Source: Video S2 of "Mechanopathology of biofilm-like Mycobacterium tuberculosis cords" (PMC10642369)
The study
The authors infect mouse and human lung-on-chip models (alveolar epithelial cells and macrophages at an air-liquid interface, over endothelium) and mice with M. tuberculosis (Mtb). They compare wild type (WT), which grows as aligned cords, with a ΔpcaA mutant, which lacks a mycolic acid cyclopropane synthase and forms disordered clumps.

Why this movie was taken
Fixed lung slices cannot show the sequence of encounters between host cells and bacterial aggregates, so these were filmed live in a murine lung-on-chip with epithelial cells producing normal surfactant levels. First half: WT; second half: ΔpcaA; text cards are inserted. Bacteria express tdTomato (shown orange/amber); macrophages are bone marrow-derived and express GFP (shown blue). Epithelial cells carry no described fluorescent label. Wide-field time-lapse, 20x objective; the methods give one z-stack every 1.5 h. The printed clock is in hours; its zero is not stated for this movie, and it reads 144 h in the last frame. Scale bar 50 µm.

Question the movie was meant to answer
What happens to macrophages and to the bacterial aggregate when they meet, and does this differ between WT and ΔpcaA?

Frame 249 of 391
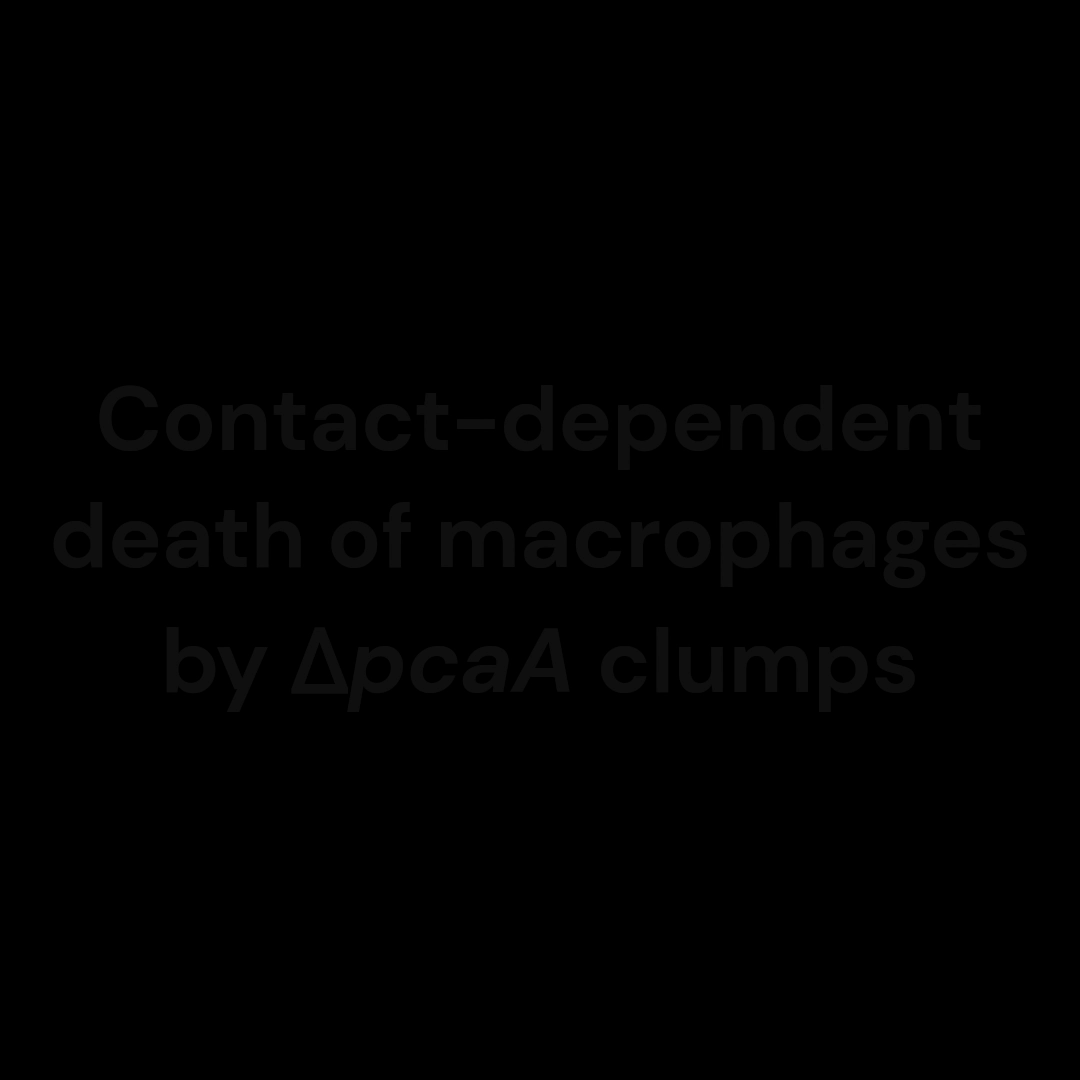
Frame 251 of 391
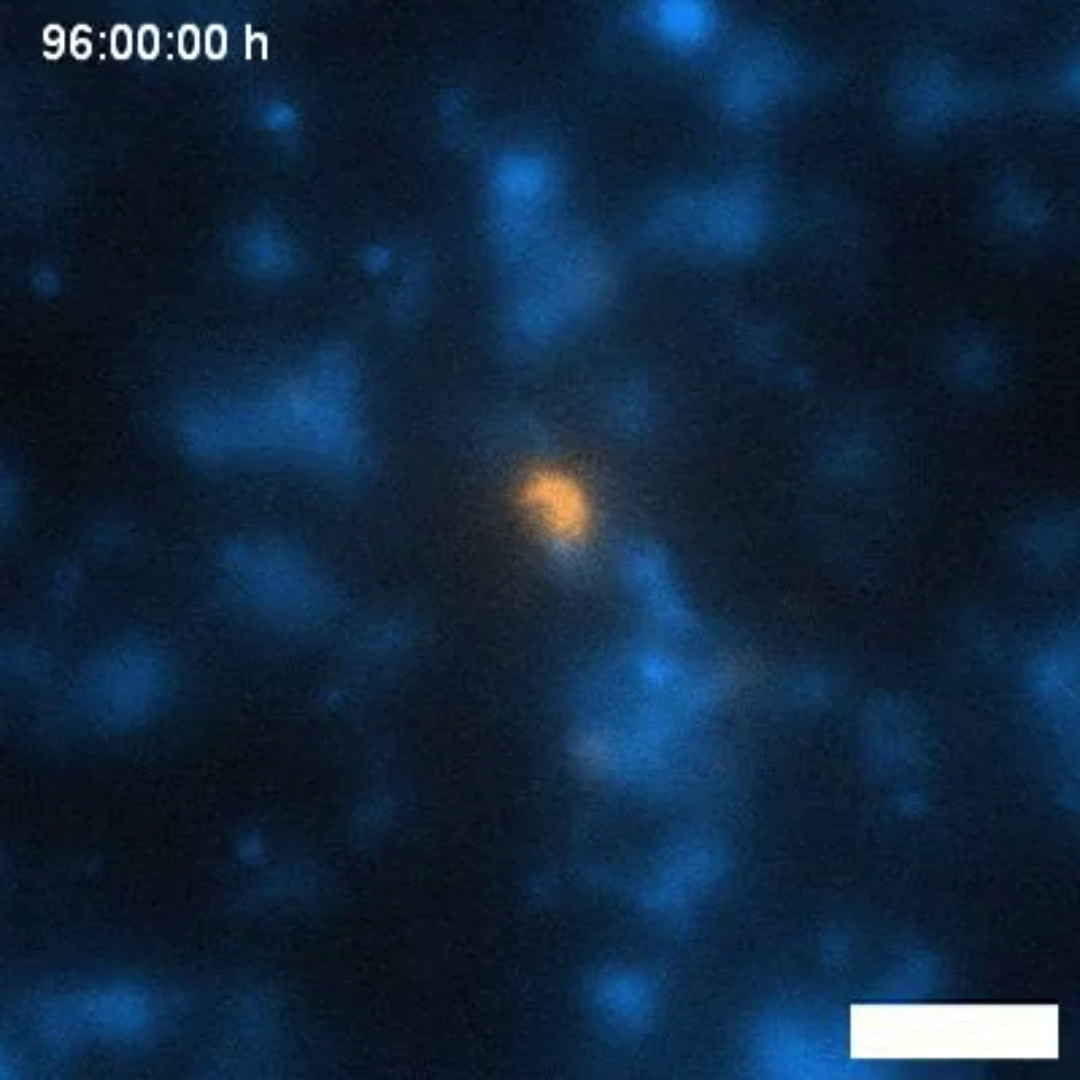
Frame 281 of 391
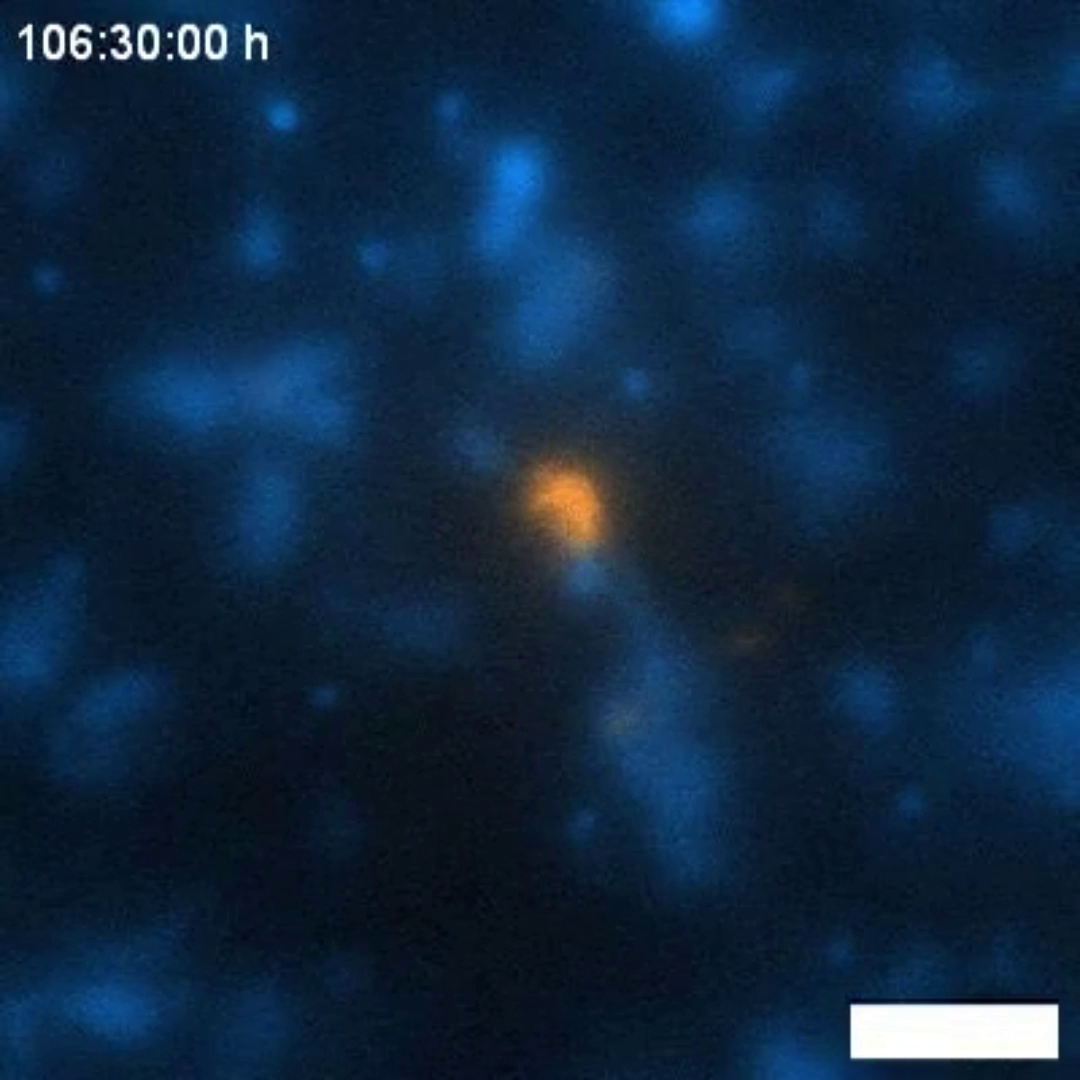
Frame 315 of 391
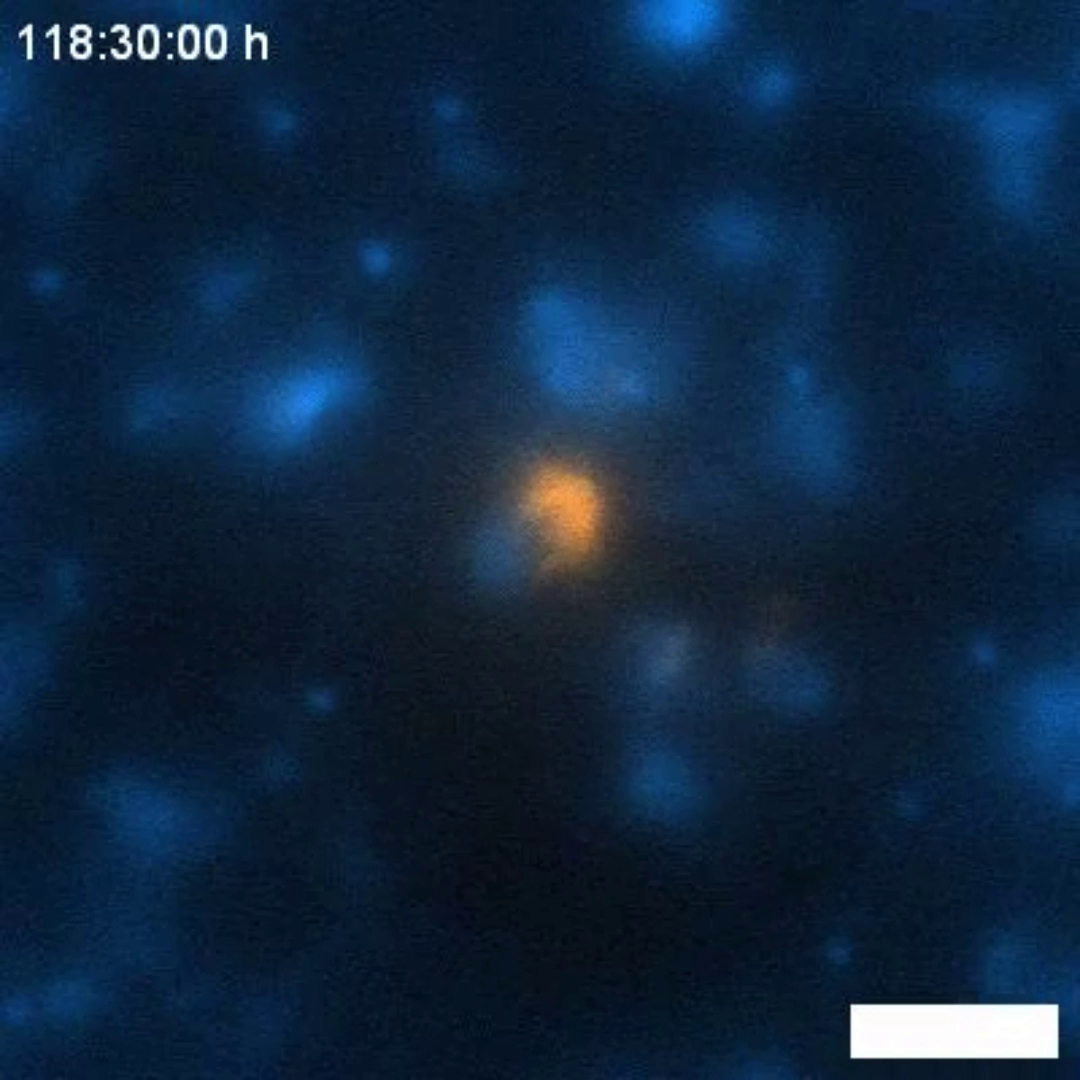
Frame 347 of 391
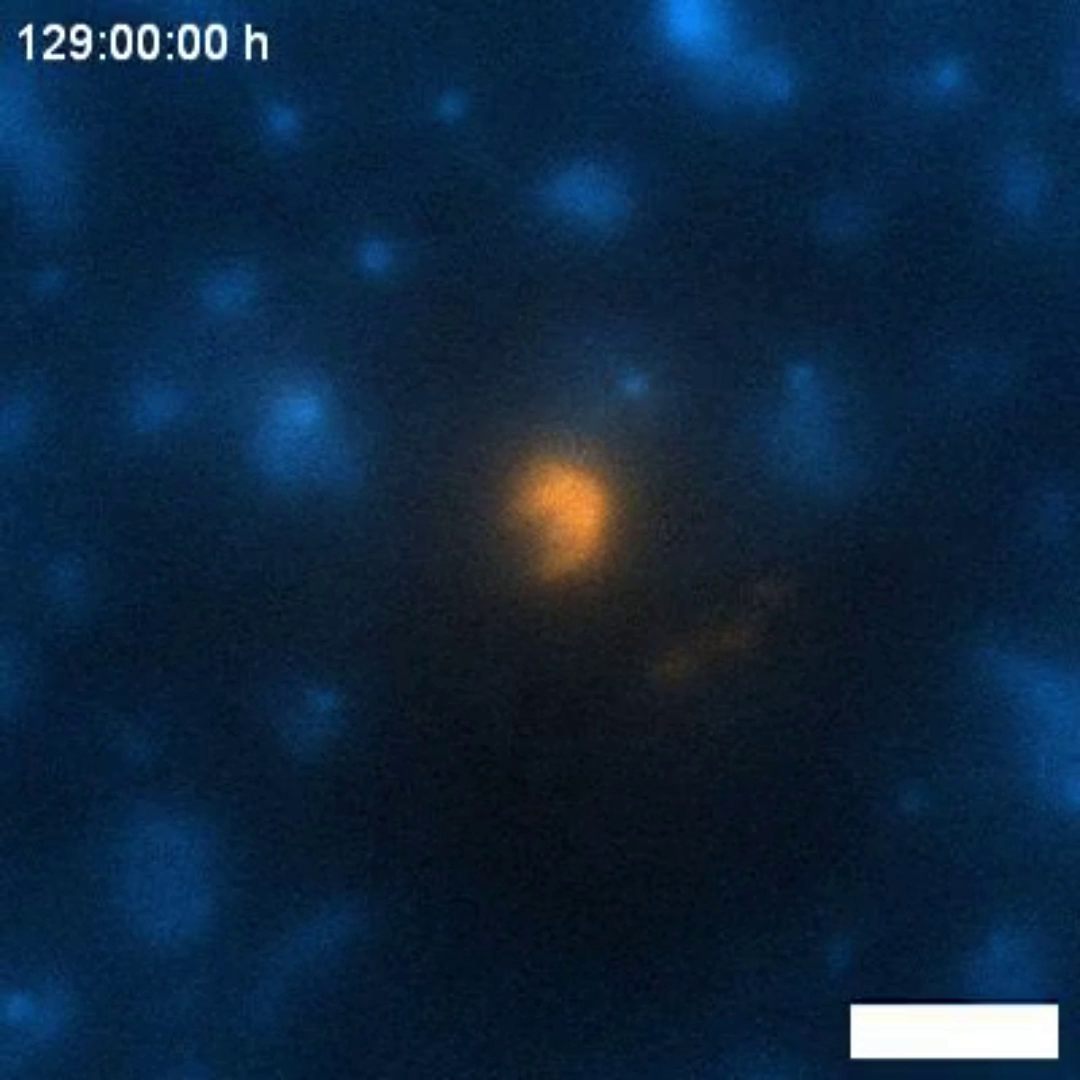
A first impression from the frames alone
A macrophage seems to carry one small ΔpcaA group toward another and leave both as a joined linear strand when it disappears. Seen: at 96 h one faint tdTomato patch overlaps a GFP-positive macrophage and a second lies beyond its margin. From about 106.5 to 118.5 h the first patch moves with GFP-positive cytoplasm, some tens of micrometres in total by eye. The second patch stays almost fixed, so the gap between them shrinks. When that cell's GFP is lost (121.5-124.5 h), a continuous strand roughly 35 µm long spans the two last positions. Inference: a dying host may enlarge bacterial aggregates by transport and deposition as well as by replication. The linear form is notable in a mutant described as disordered, but it could reflect the shape of the dead cell's process or a membrane feature and need not be cording. Alternative: two out-of-focus groups were always joined and were partly masked by GFP.

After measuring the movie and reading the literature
Immune cell carries bacteria toward a second group
In one filmed event in a lab-grown lung model, a small group of tuberculosis bacteria moved together with immune cells toward a stationary group, and the gap between them filled after the immune cell's glow vanished, though true joining is unproven.

What cannot be decided comes first. This is one event in one field of a two-dimensional wide-field movie. Contact in depth, host death, and uptake versus attachment are untested, and the only natural counter-test went the other way: when the small group came near the main clump at 111 h it retreated without joining.

What is seen is still more than a clump killing macrophages. Beside the main clump are three faint bacterial patches. One (A) sits in a GFP-positive macrophage; the others (B, with dim C beyond it) form a nearly fixed pair. After subtracting GFP bleed-through and the clump's halo, A moves 28-29 µm net between 96 and 121.5 h, inside GFP at 19 of 19 time points to 123 h, while B stays within a few µm from 99 to 120 h. Frame shifts are at most about 1 µm. The gap falls, unevenly, from 40 to about 20-24 µm. The first reader's central observation is right.

Three details change the story. GFP near A shrinks to about a third by 103.5 h and nearly doubles at 105 h as a body arrives from below, so A was probably held by at least two macrophages in turn. B touched the edge of the first GFP mass at 96 h, so the groups may share a history. GFP disappears between 120 and 121.5 h, but the gap fills over about 6 h. B's apparent 7 µm shift then is weak evidence of movement.

Blurring the earlier images does not reproduce a filled gap with the observed narrow width and bright ends, so lateral defocus alone is unlikely. Overlap at different heights remains possible; I put true joining at 0.45. Death is inferred: a GFP remnant left on a still A fits lysis, but a neighbouring GFP body vanishes simultaneously.

The interpretation is partly supported. Displacement with macrophages is well supported for this event; deposition at death is plausible; aggregate enlargement by this route is unproven. The linear outline needs no cording: three patches in a row suffice.

The paper reports contact-dependent killing by both strains and shows this field to 108.5 h, not the later approach. The nearest paper opened describes serial killing, in which successive macrophages take up infected corpses and die, and the clump enlarges by growth (PMC5319838). Left as new is the spatial case: one group displaced toward another. The one other movie opened, WT only, showed no such encounter in sampled frames. Raw z-stacks and two-colour bacteria would decide.

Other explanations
1. One stationary strand masked by GFP or focus: about 0.05 for A's movement. Against: A is a separate moving peak in GFP-subtracted red at all times before 121.5 h, and mid-gap signal is low.
2. Projection overlap without contact: about 0.35 for the join. For: wide field, 10 µm z-steps on the Nikon, and the strand broadens later (mid width 13-14 µm from 136.5 h). Against: a smooth narrow bridge at 124.5-126 h, persisting about 20 h.
3. Bacteria already nearby, out of focus or freed from the dead cell, fill the gap: about 0.3, compatible with joining. For: red in the strand box is 236-251 at 121.5-127.5 h against 163-225 at 111-120 h, except 239 at 121.5 h already. The sum also rises from 61 at 96 h because GFP is over-subtracted, so it is weak evidence.
4. Replication alone: about 0.1. Mid-gap signal rises fourfold in 6 h while the main clump rises slowly.
5. The carrier left or defocused rather than dying: about 0.3. For: two neighbouring GFP bodies vanish in one interval. Against: other GFP cells persist, reference-dot contrast is steady, and a GFP remnant stays on A.
6. B is moved by an unlabelled epithelial cell or by contracting debris: possible for its 7 µm shift.
7. True ΔpcaA cording: not supported; bacilli are not resolved and three patches in a row suffice.

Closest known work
Nearest opened: PMC5319838 (passages). Time-lapse of Mtb in human macrophages: aggregates kill the host, Mtb grows as a clump in the corpse, a new macrophage internalises the dead infected cell and dies; single macrophages also take up several clumps. Same: successive hosts, death, bacteria left in place. Different: enlargement is by growth. Left as new: one tracked case of a group displaced with macrophages toward a separate stationary group, with the gap filling after GFP loss. I read passages, not the whole paper.
PMC12893048 (opened, passages): zebrafish M. marinum; dying infected macrophages engulfed by newcomers. Same: hand-over. Different: granuloma, bacteria stay intracellular.
PMC7735758 (opened, passages): same murine lung-on-chip; macrophages can cross between faces; no merging in the passages read.
Not opened, abstract openings only: PMC5524727 (M. abscessus aggregates released from damaged macrophages grow cord-like), PMC5350509 (replication in necrotic macrophages), PMC4509513 (uptake of infected corpses).

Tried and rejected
Drift, repeated or spliced frames, and GFP bleed-through as causes of A's movement: rejected. Lateral defocus as the sole cause of the bridge: blur simulation did not reproduce it; axial overlap could not be tested.

Measurements against my reading: A's approach is not monotonic (back-step at 105 h, retreat from the main clump after 111 h, gap widening 112.5-114 h and 117-120 h); bridge filling is uneven (valley 0.53 then 0.47; 0.86 then 0.75); two GFP bodies vanish together; the strand broadens late; one reference dot deviates 5.5 µm, comparable to B's 7 µm shift, so B's shift is weak; red in the strand box is not conserved. Three-Gaussian widths hit their bound at several times from 114 h on, so late centres are approximate.

Repeat in the WT half: moving specks are visible but tdTomato is missing at most early time points and the field jumps near 118.5 h; not tracked. mmc1: cords and a small stationary satellite, no two-patch encounter in the sampled frames. Cording of the strand: not resolvable.

